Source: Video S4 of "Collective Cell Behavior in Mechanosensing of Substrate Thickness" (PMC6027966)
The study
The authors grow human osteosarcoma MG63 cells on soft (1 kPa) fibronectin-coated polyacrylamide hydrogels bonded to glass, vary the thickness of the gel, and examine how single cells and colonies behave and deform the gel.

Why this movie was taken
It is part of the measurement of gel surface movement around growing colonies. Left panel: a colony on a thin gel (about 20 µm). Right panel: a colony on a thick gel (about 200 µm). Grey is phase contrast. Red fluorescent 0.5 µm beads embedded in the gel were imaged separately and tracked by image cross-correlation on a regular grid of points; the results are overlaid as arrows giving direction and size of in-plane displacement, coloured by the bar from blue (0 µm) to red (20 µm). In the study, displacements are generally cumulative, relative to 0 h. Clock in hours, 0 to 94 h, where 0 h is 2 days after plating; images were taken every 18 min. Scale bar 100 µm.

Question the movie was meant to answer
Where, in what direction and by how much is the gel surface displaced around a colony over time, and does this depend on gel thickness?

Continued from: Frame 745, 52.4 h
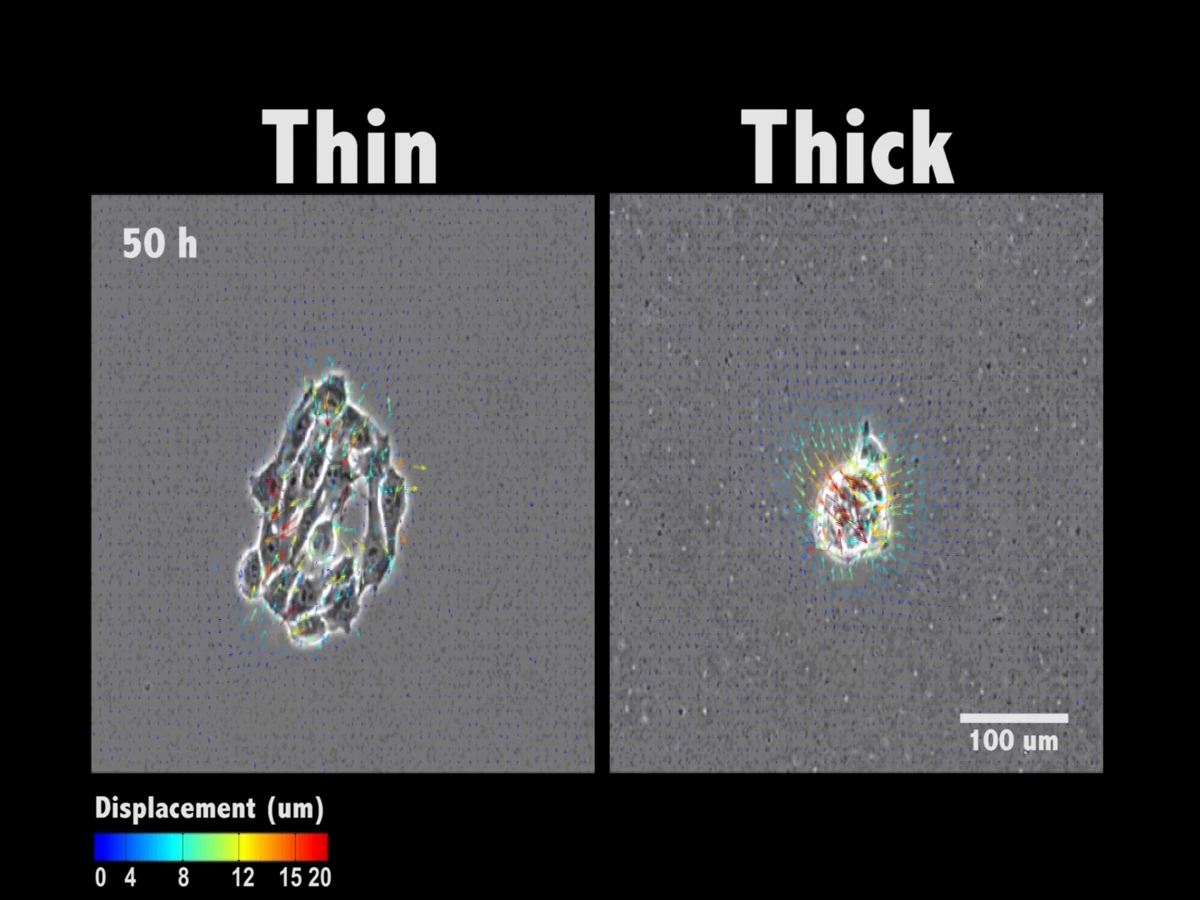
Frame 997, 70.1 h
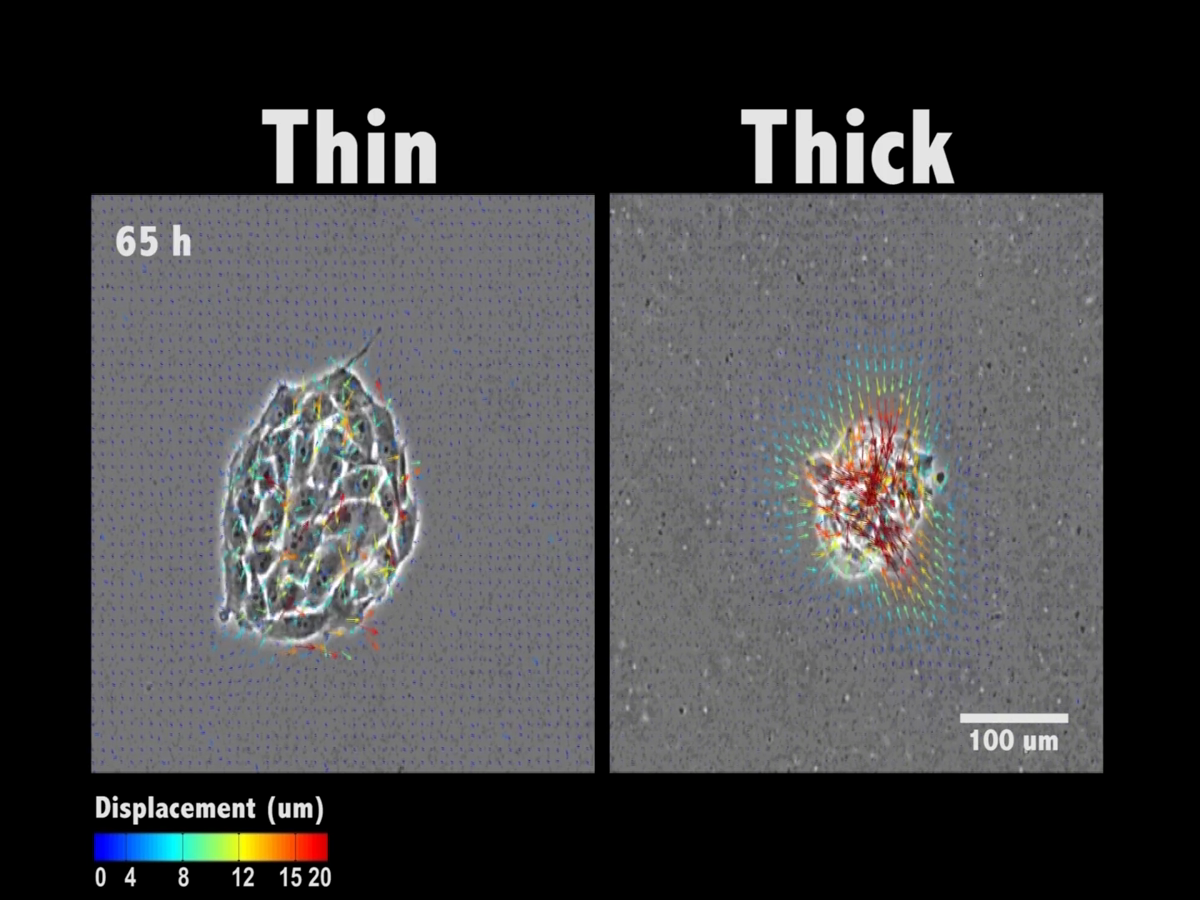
The thick-gel colony pulls its gel much harder as it draws two outlying cells back in, while the thin-gel colony closes into a cohesive, smooth-edged sheet. The thick-gel colony's upper cell stays extended, and from about 54 h a second process grows from its lower right. From about 58 h gel along both processes moves strongly toward the colony, and by about 63 h both have been drawn back in. The gel beyond the lower right stays displaced by roughly 8–15 µm after the process has gone, so it has not sprung back and is probably still held by the colony. The colony is now about 120–130 µm wide. Inward displacement remains at about 8 µm some 60–70 µm above it. Arrows at the 20 µm limit cover its centre and right side, but the bead pattern beneath it no longer matches its starting pattern well, so those values are uncertain. A bright, rounded lower group overlies weaker displacement and may grip poorly.

The thin-gel cells cover about 255 by 185 µm and are changing from elongated to more polygonal, so the looseness I noted was temporary. Many cells round brightly and re-flatten, and proliferation with tighter contacts probably filled the gap. An upper edge cell extends a thin process roughly 40 µm long over about two hours without obvious new displacement at its tip, perhaps because it carries little load. Most large, disordered arrows beneath the sheet are probably errors: in the bead images gel at both ends moves inward by about 4 µm, the sides less, and the field stops close to the edge. The smaller colony's longer reach again favours thickness over colony size.

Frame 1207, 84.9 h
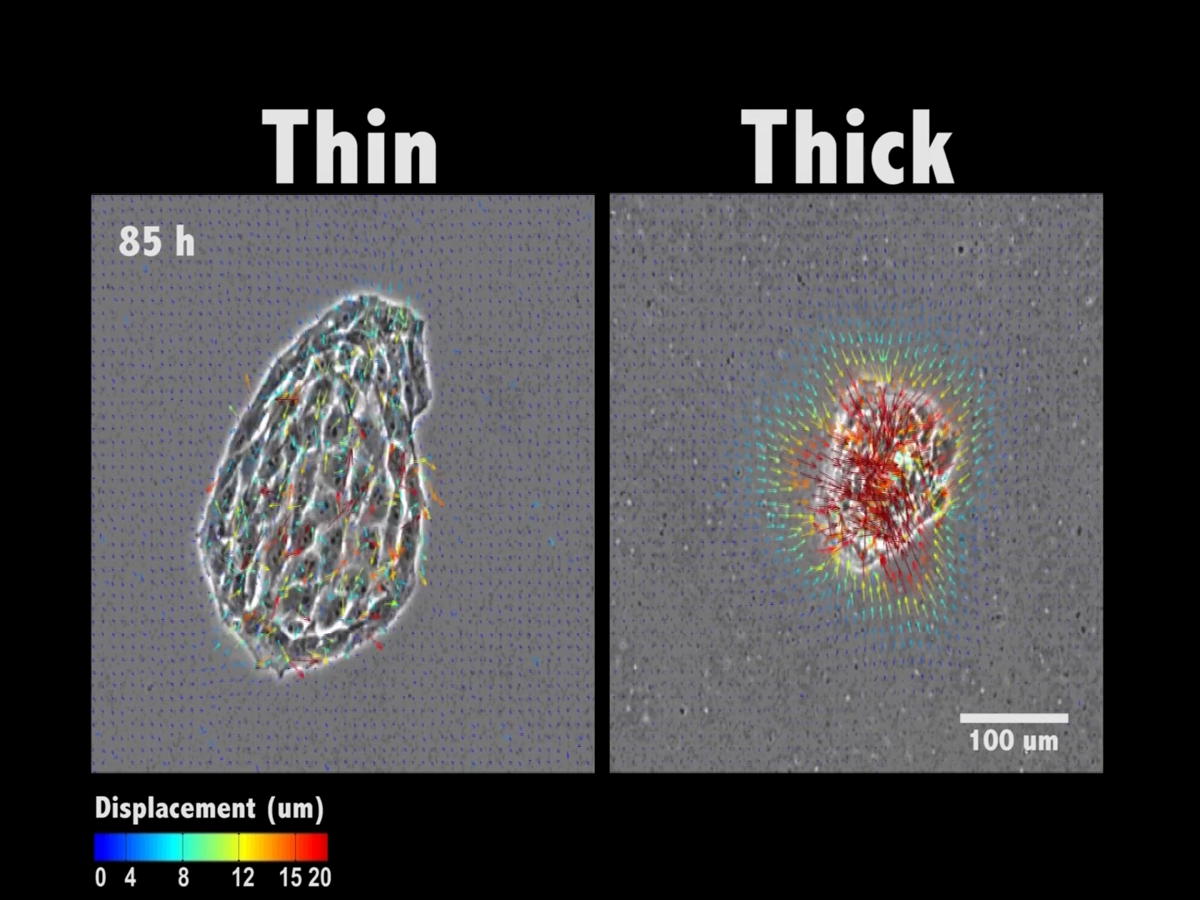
The thin-gel sheet is advancing mainly at its upper end, while the thick-gel colony stays heaped and now hauls gel inward from every side. The on-screen clock runs from 65 to 85 h here and skips from 70 to 80 h, so speeds are uncertain. The thin process at the sheet's top thickens into a cell body early in the interval, other cells follow, and the edge moves about 75 µm; the process was therefore the start of that advance. Several cells near the new edge and inside the sheet round brightly and re-flatten, suggesting division. The sheet measures roughly 360 by 215 µm. Late on, its angular tip rounds into a smooth cap, and the polygonal cells lengthen and converge toward it, probably through junctional tension and shared polarity. The bead images show gel at both ends moving inward by about 3–4 µm, and gel outside stays nearly still.

The thick-gel colony is only about half as long. Its left side has strengthened most, while right-hand lobes that protrude for much of the interval overlie weaker displacement and probably grip less. An 8 µm inward ring lies some 40–65 µm beyond the edge, further evidence for thickness. Arrows reach the 20 µm limit across most of the colony, but the beads beneath it can no longer be matched well to their starting pattern. Cells probably also press or pull the surface out of focus there, so the true displacement under the colony is unknown.

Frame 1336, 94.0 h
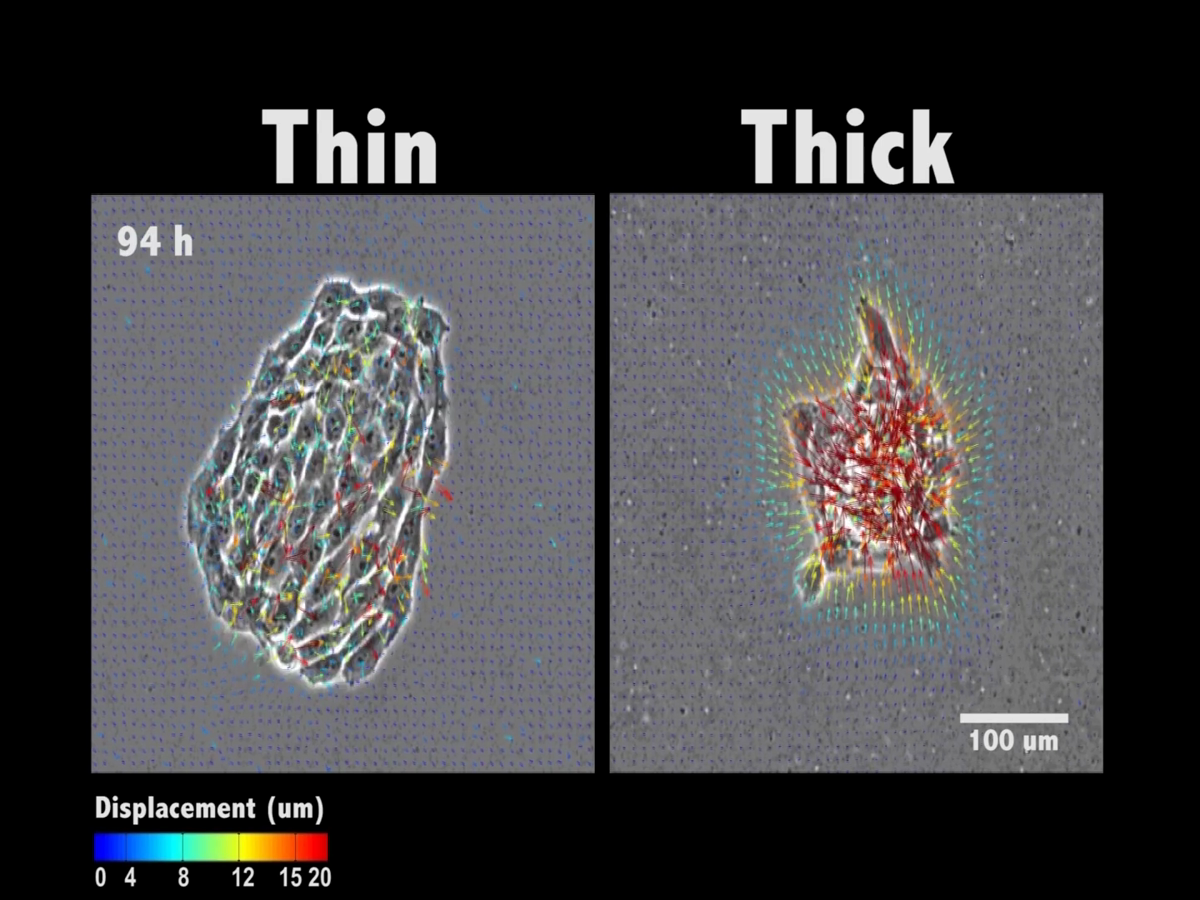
The thick-gel colony is breaking its compact outline and putting traction on gel it had not yet reached. From about 90 h its upper edge sends out a pointed process that lengthens to roughly 70 µm by 94 h, while the upper-left side spreads into a corner. The inward displacement field moves up with the process, at up to 20 µm along it and about 8 µm some 30–40 µm past its tip, as expected if new adhesions there pull back toward the colony. A lower-left cell also protrudes late, with much weaker displacement around it, so it probably grips poorly. The bright core remains heaped, so the yielding gel slows spreading rather than preventing it.

The thin-gel sheet, now about 375 by 240 µm, widens as a left-hand point extends and is absorbed by 91.5 h. Bright cells round and re-flatten within an hour or so, suggesting continued division. The outward right-edge arrows stay fixed for hours despite cell movement, favouring tracking error. The bead images show a weaker, orderly pull instead: gel at the sheet's two ends moves inward by about 3 µm and gel along its sides by about 1 µm. At 20–40 µm beyond the edge this is only 1–2 µm, against about 8 µm around the thick-gel colony. The larger sheet barely moves the gel beyond its edge, as the thickness prediction expects.

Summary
MG63 cells grip fibronectin and contract, and the gel moves as far as its glass base allows. Early on (0–5 h), about five cells on the thin gel and a single cell or very small group on the thick gel are rounded and move the gel only locally; three thin-gel cells divide between 3 and 4.5 h. On the thick gel a coherent field appears by about 10.5 h, as one protruding cell is drawn back, and four or five cells maintain it at 20 h. It strengthens in steps, around 30–33 h, around the 45 h clock reading, and from the 55 h clock reading as two outlying cells are pulled in. The thin-gel cells flatten into a sheet, loosen and align around 52 h, then close up by the 65 h clock reading (frame labelled 70.1 h). They reach about 375 by 240 µm at 94 h. The thick-gel colony stays heaped, with cells repeatedly extending and returning, until a process from about 90 h carries traction outward. Probably the thin gel feels stiffer and favours spreading, while the thick gel yields and favours cohesion. The clock skips from 70 to 80 h, so late speeds are uncertain.

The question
Largely answered for the surrounding gel. On the thick gel, displacement is centripetal. It falls to about 8 µm roughly 30–65 µm beyond the edge (65 h clock and 94 h). Beneath the colony it is uncertain: arrows sit at the 20 µm limit, but the bead pattern there no longer matches its start, and the authors report beads leaving focus under thick-gel colonies. On the thin gel, displacement is also inward but small, about 3–4 µm at the two ends of the sheet and less along its sides from 70 h on. At 20–40 µm beyond the edge it is only 1–2 µm, although that colony is larger. Most of the large, disordered arrows beneath the sheet are probably tracking errors, since beads under them can be followed late in the movie and have usually moved only a few micrometres. The difference in reach fits thickness, and bone marrow stromal cells also deform thick gels more than thin ones (PMC11444768), but one colony per gel cannot prove it. In another pair of colonies from the study the thin-gel one also ends larger. Absolute lengths are approximate, because scale bars differ between the study's movies of the same colonies.

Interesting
1. Thick-gel displacement grows in surges, several of which coincide with a cell extending and being drawn back (about 6–12 h, 26–33 h and 54–63 h). The one around the 45 h clock reading follows rounding into a dome and partly relaxes. Extension may recruit fresh gel that contraction then hauls in. High confidence in the surges, moderate in the link. Test: replicate colonies with a live myosin reporter, block protrusion with an Arp2/3 inhibitor, then relax with blebbistatin and check bead recoil.

2. The late thick-gel process carries strong inward displacement, whereas the thin-gel process near the 65 h clock reading showed no obvious new displacement at its tip, yet it led the sheet's advance. A thin gel may let a cell advance with little substrate movement. Moderate confidence, as a thin gel could hide traction. Test: image paxillin and calculate stresses with a finite-thickness model.

3. Thin-gel cells align with the long axis of the sheet, and the gel moves inward mainly at its two ends. Tension carried along the aligned cells could be balanced there and could guide upward growth. High confidence in alignment, good in the pattern at the ends, low in mechanism. Test: stain actin and phospho-myosin, ablate edge cables and disrupt cell-cell adhesion.

